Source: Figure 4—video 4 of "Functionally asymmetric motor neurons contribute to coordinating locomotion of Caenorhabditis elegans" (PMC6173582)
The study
The authors use optogenetics, behaviour and calcium imaging to test what the AS class of cholinergic ventral cord motor neurons does in crawling. By the wiring diagram, these neurons contact dorsal body muscle and the inhibitory VD neurons.

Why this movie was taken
It is one of a set in which AS neurons are inhibited in only one part of the body (anterior, midbody or posterior); this is the posterior case. A young adult crawls freely on agar and is followed by a tracker. It expresses ACR1, a light-gated chloride channel that hyperpolarizes neurons, in AS neurons (and some other head and tail neurons, hence the targeted light). Single greyscale transmitted-light view; no fluorescence is shown. About 20 s without blue light, then 470 nm light on body segments 9-10 of 11, numbered from the head; an on-screen label and worm diagram mark this. The caption gives 1.8 mW/mm2, the methods 70 µW/mm2. Playback 3x; no clock or scale bar.

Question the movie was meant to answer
Does inhibiting AS neurons in the posterior segments change the animal's crawling or body wave, and if so where along the body?

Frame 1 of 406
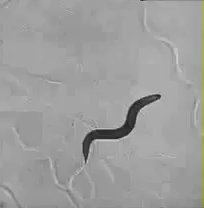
The young adult lies on its side on agar with a body wave spread along its whole length, the posture of a crawling animal whose motor circuit is not yet being inhibited; no light label is present. Dorsal and ventral body-wall muscles contract in alternation to make such a wave. Cholinergic motor neurons excite muscle on one side, while GABAergic D neurons relax the opposite side. In forward crawling, bends start near the head and travel tailward, aided by B-type neurons and by proprioceptive coupling between neighbouring segments. By the wiring diagram, AS neurons should excite dorsal muscle and, through VD neurons, relax ventral muscle, which together would favour dorsal bending. Light on segments 9-10, just ahead of the tail tip, will open ACR1 and hyperpolarize the local AS neurons, testing whether their loss stays local or also disturbs the wave further forward.

At this moment the blunt head leads away from the pointed tail, and three alternating bends run along the body, including a clear one in the posterior, so posterior muscle can hold curvature before inhibition. A groove in the agar meets the tail, which fits forward crawling, but one frame cannot establish direction or speed. Nor can dorsal be told from ventral here.

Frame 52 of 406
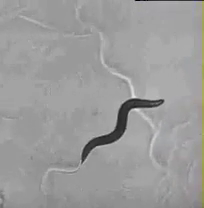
The motor circuit is driving steady forward crawling, which settles the direction left open earlier: the animal advances roughly half a body length over the agar, and its tail draws out a fresh wavy groove. The head starts a bend to one side, then to the other, and each bend passes back along the body. The neck bend of the first frame now lies near the tail, while the first new head bend has become the midbody bend. The posture nearly repeats, so the animal has completed about one undulation.

This sequence fits successive segments being recruited from head to tail, probably by B-type neurons and proprioceptive coupling, with AS neurons contributing in their dorsal phase. Segments 9-10 curve to one side and then the other, so posterior muscle on both sides is working. With no light label shown, this is the baseline: later loss of posterior bending or slowing can be compared with it. Crossing an old track does not interrupt the wave.

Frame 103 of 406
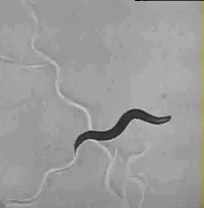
The motor circuit is still driving regular forward crawling, with no light label shown, so this is a second baseline cycle. The head bends to one side, straightens, bends to the other, then begins to turn back, returning the animal to nearly its earlier posture. It again advances roughly half a body length, so the rhythm and stride are repeatable.

The old track now acts as a landmark: the bend that lay at the neck where the body crossed it stays at that spot while the animal slides through, and ends up close to the tail. The wave therefore passes backward along the body about as fast as the animal moves forward, with little slip, so muscle contraction is turned efficiently into thrust.

Segments 9-10 curve to both sides as each bend arrives, which requires posterior dorsal and ventral muscle to alternate. AS neurons probably help in the dorsal phase, but normal crawling alone cannot separate their share from that of other motor neurons.

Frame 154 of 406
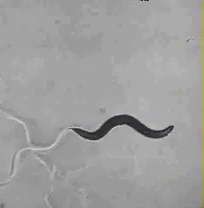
The motor circuit completes about a third cycle of forward crawling, still with no light label, so posterior AS neurons remain uninhibited. The head lifts to one side, swings widely to the other, then turns back as the animal advances a little over half a body length, if anything slightly faster than before.

The neck bend from the start of this interval travels back into the posterior, while the new head bend becomes the midbody bend. The bend ahead of it passes through segments 9-10 and off the tail, leaving its shape in the groove at almost the same place on the agar. Posterior muscle therefore passes on the wave with little slip.

The new midbody bend turns the body through about 67 degrees, more than the same-side bend one cycle earlier (about 54) but no more than the one before that (about 65). Bends that are deeper behind the neck are also deeper at midbody, so bend size is probably set largely near the front and then handed back by segmental coupling. Such natural variation, some 25% between cycles, means one altered bend during light would be weak evidence for an AS effect.

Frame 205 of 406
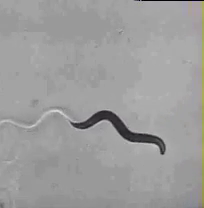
The motor circuit keeps forward crawling going while the head begins to steer toward one side, still with no light label visible. The head makes a full, deep bend to that side, but its return bend is brief and becomes a shallow neck bend of about 40 degrees, before the head hooks sharply to the first side again. The two hooks are only about 3 s apart, against a little over 4 s earlier. The animal's path curves as a result, even though it still advances about half a body length or slightly more.

Unequal head bends like these probably come from head and neck motor circuits, which are known from other work to bias head swings during steering. Posterior AS inhibition cannot be credited with this change while the label is absent.

Segments 9-10 still bend to one side, then the other, and back, and the tail slides through the earlier midbody bend left in the groove. The posterior wave is therefore intact. A deep bend of nearly 80 degrees now lies just ahead of segment 9 and will enter the posterior first. The shallow bend behind the neck follows it, so a weak posterior bend in the following seconds could be inherited rather than caused by light.

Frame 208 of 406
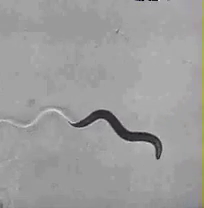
The animal is still crawling forward, and the head bend that began the turn is being handed back to the neck. The nose advances along the new direction while the apex of the bend stays nearly fixed on the agar, so more of the anterior body now lies beyond it. Muscle on the inside of the turn is probably being recruited segment by segment as the head passes through, rather than the head simply tightening in place.

Behind it, the deep bend just ahead of segment 9 also holds its place while the tail slips a short way forward, so this bend is about to enter the posterior segments with little slip. The interval is only a small part of one cycle and shows no pause or sudden relaxation near segments 9-10.

No readable light label is visible, although onset could be near at about half the movie. Without it, this continued bending cannot show whether posterior AS neurons are active or inhibited.

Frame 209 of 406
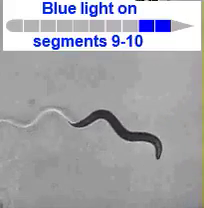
The posterior AS neurons now come under inhibition: the label appears, marking blue light on segments 9-10. The animal's picture under the label repeats the one before it, so no crawling time separates the two and the unchanged posture says nothing yet about a response. ACR1 probably opens within milliseconds, letting chloride hyperpolarize the AS neurons, but muscle takes longer to lose tension and the agar groove also holds the body's shape.

The posture does fix the starting point. The deep bend of about 80 degrees has its apex at the front border of segment 9, so the lit segments hold its rear flank and the start of the opposite bend that is leaving by the tail. The shallow bend lies at midbody and the steering bend at the head. The first test is therefore whether the deep bend crosses the lit segments at full depth, followed by the shallow one and then the steering bend. If AS drive matters locally, dorsal bending there should probably weaken first. The head was already steering before onset, so the turn is not a light effect.

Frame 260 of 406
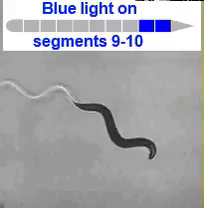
The motor circuit keeps passing the body wave through segments 9-10 although their AS neurons should have been hyperpolarized throughout, so their inhibition neither stops the animal nor visibly erases posterior bending in this first cycle. The crawl does slow. The head unbends, makes a full bend to the other side, then hooks back very deeply, but the two same-side hooks are about 5.3 s apart, against about 4 s in the baseline, and the animal covers only about three quarters of its baseline distance. Loss of AS drive could slow the rhythm, but the deep head bends of the turn began before light and could also do so.

The bend at the front of segment 9 at onset crosses the lit segments at about 80 degrees, as deep as its baseline counterparts, and remains in the groove. The shallow bend follows at about 40 degrees, the same as at the neck before light, so it is inherited rather than weakened locally. Muscle there may still be driven by B-type neurons and proprioceptive coupling, while the agar groove helps guide the tail; AS inhibition could also be incomplete.

The steering bend has now reached the front of the lit region at about 63 degrees, little changed from 70 behind the neck. It is an ordinary bend by this stage; the new head hook is deeper and will be the stronger test.

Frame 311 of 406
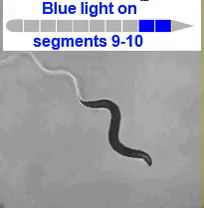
The posterior circuit keeps passing bends at full depth with AS neurons under light in segments 9-10. The steering bend crosses the lit region and leaves by the tail, its shape kept in the groove. The opposite bend follows and turns the lit segments through about 78 degrees, slightly more than it did behind the neck and more than any same-side bend there in the baseline. The deep head hook from the start of the interval has now reached the front of segment 9 at about 90 degrees. Bends to both sides survive, so dorsal bending is not abolished, whichever side is dorsal.

Local muscle is probably still recruited by B-type neurons, which are known to pass bending tailward by sensing curvature ahead of them (PMC5780042), with the tail also steered by the groove.

What has changed is tempo. The head unbends, swings fully to the other side and starts to hook back, but a cycle now takes nearly 6 s, against about 4 s in the baseline, and the animal again covers only about three quarters of its baseline distance. In other work, impaired GABA transmission slows crawling and lowers undulation frequency (PMC7986531), so less AS drive to VD neurons is one possible reason. Curved steering or ordinary variation remain others.

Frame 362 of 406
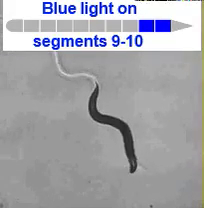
The motor circuit has stopped turning its body wave into progress, about 13 s into posterior AS inhibition. The animal first crawls on. The deepest bend so far crosses segments 9-10 under light at over 100 degrees and leaves by the tail, and the head hook in progress is handed through the neck toward midbody. Then the tail stops sliding along its groove and the body holds its posture for nearly the last 2 s. In that time it even slips back by about 3% of its length as the nose withdraws, leaving a faint trace on the agar. Net advance is only about a fifth to a quarter of a body length.

The next head bend, to the opposite side, reaches only the front of the neck, weakens and is erased as the head swings back, so the anterior body straightens. Segments 9-10 stay strongly curved, at about 90 degrees, so their muscle has not gone slack. The failure is therefore in starting and propagating a new bend well ahead of the lit region, not in local bending.

AS loss may disturb coupling between segments, including signals from posterior to anterior, or ACR1 in tail neurons may weaken forward drive. The slight withdrawal could be a brief switch toward backing. The delay also leaves a spontaneous pause or a response to blue light itself possible.

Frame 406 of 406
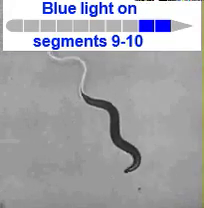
The motor circuit restarts its body wave with the light still on, so the pause was temporary. For roughly the first 1.7 s the body barely slides while the head swings across to the opposite side, with one brief withdrawal. The head then bends strongly and this time the bend is handed back through the neck toward midbody, while the head curls deeply the other way. Crawling resumes with a short push at about baseline pace, then drops to roughly 40% of it as the head curls, so the animal covers only about a sixth of a body length.

The curve held in segments 9-10 is leaving by the tail and remains in the groove, and the next bend enters the lit segments at about 67 degrees, within the baseline range. The failure of propagation was therefore not lasting, and a spontaneous pause or partly weakened forward drive now fits better.

In this animal, posterior AS inhibition leaves bending to both sides intact, including under the light, while crawling is slower throughout the light period and pauses once. Remaining B-type drive, proprioception and groove guidance probably compensate locally. Linking the slowing or the pause to AS loss would need repeats and light-only controls, since deep head bends also accompany the slowing.

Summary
Crawling depends on alternating dorsal and ventral muscle contraction. Cholinergic motor neurons excite one side while GABAergic D neurons relax the other; AS neurons should favour dorsal bending. Times are approximate, scaled to the 20 s baseline.

From 0 to 15 s, the animal made about three and a half regular forward undulations of a little over 4 s each, each advancing it roughly half a body length. Head bends passed tailward with little slip, probably through B-type drive and proprioceptive coupling. From 15 to 20 s, unequal head bends steered it into a turn before light.

Light reached segments 9-10 at about 20 s (frame 209, a repeat of the previous picture). ACR1 should then have hyperpolarized the local AS neurons, yet over the next 10 s bends to both sides crossed the lit region at full depth. The rhythm slowed to nearly 6 s per cycle and the advance fell to about three quarters. At about 33-36 s the body stopped, with a slight backward slip, while the head kept swinging. Propagation then resumed more slowly with the light still on, and the movie ended at about 39 s.

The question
The movie answers this partly. Posterior AS inhibition did not reduce bending to either side, locally or further forward. Bends kept their depth from neck to lit segments (ratio about 1.0 in light, 1.1 before), and curvature in the lit region was as large as before. The companion animal with light on segments 3-4 shows what an effect looks like: its body bends flattened by about 40% within 10 s. With light on segments 3-11, another animal's travelling wave stalled within seconds. Here tempo and progress did fall, from around light onset, and a pause followed after about 13 s; the pause failed at the neck, well ahead of the light. One animal, already turning before onset and without a light-only control, cannot link either to AS neurons. Dorsal was not identified, and AS silencing was not verified.

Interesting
1. During the pause (frames 345-380), the head kept making small swings but one bend was erased at the neck instead of being passed on. Head and body rhythms can be separated by inhibiting neck muscle or neck motor neurons in other work (PMC5780042), which also suggests that coupling runs forward as well as back. I am confident of the failed bend, but not of its cause. Imaging calcium in head and anterior B-type neurons during pauses, with and without light, would test this.

2. Bends kept their size while the rhythm slowed. Impaired GABA transmission lowers undulation frequency and crawling speed in other work (PMC7986531), so weaker AS drive to VD neurons could slow tempo without erasing bends. I am confident of the slowing in this animal, but the cause is a guess, since a turn began before light. Straight-crawling animals with light-only controls, and the same test in animals lacking VD inhibition, would separate these.

3. Bend depth in segments 9-10 follows the depth of the same bend behind the neck, before and during light, over a range of about 40 to 110 degrees; the shallow bend made before light stayed at about 40 degrees through the lit segments. Posterior depth is therefore largely inherited from the front, by coupling or by the groove. I am confident of the match, but not of the mechanism. Inhibiting posterior B-type neurons, and crawling on softer agar or in viscous fluid, would test it.

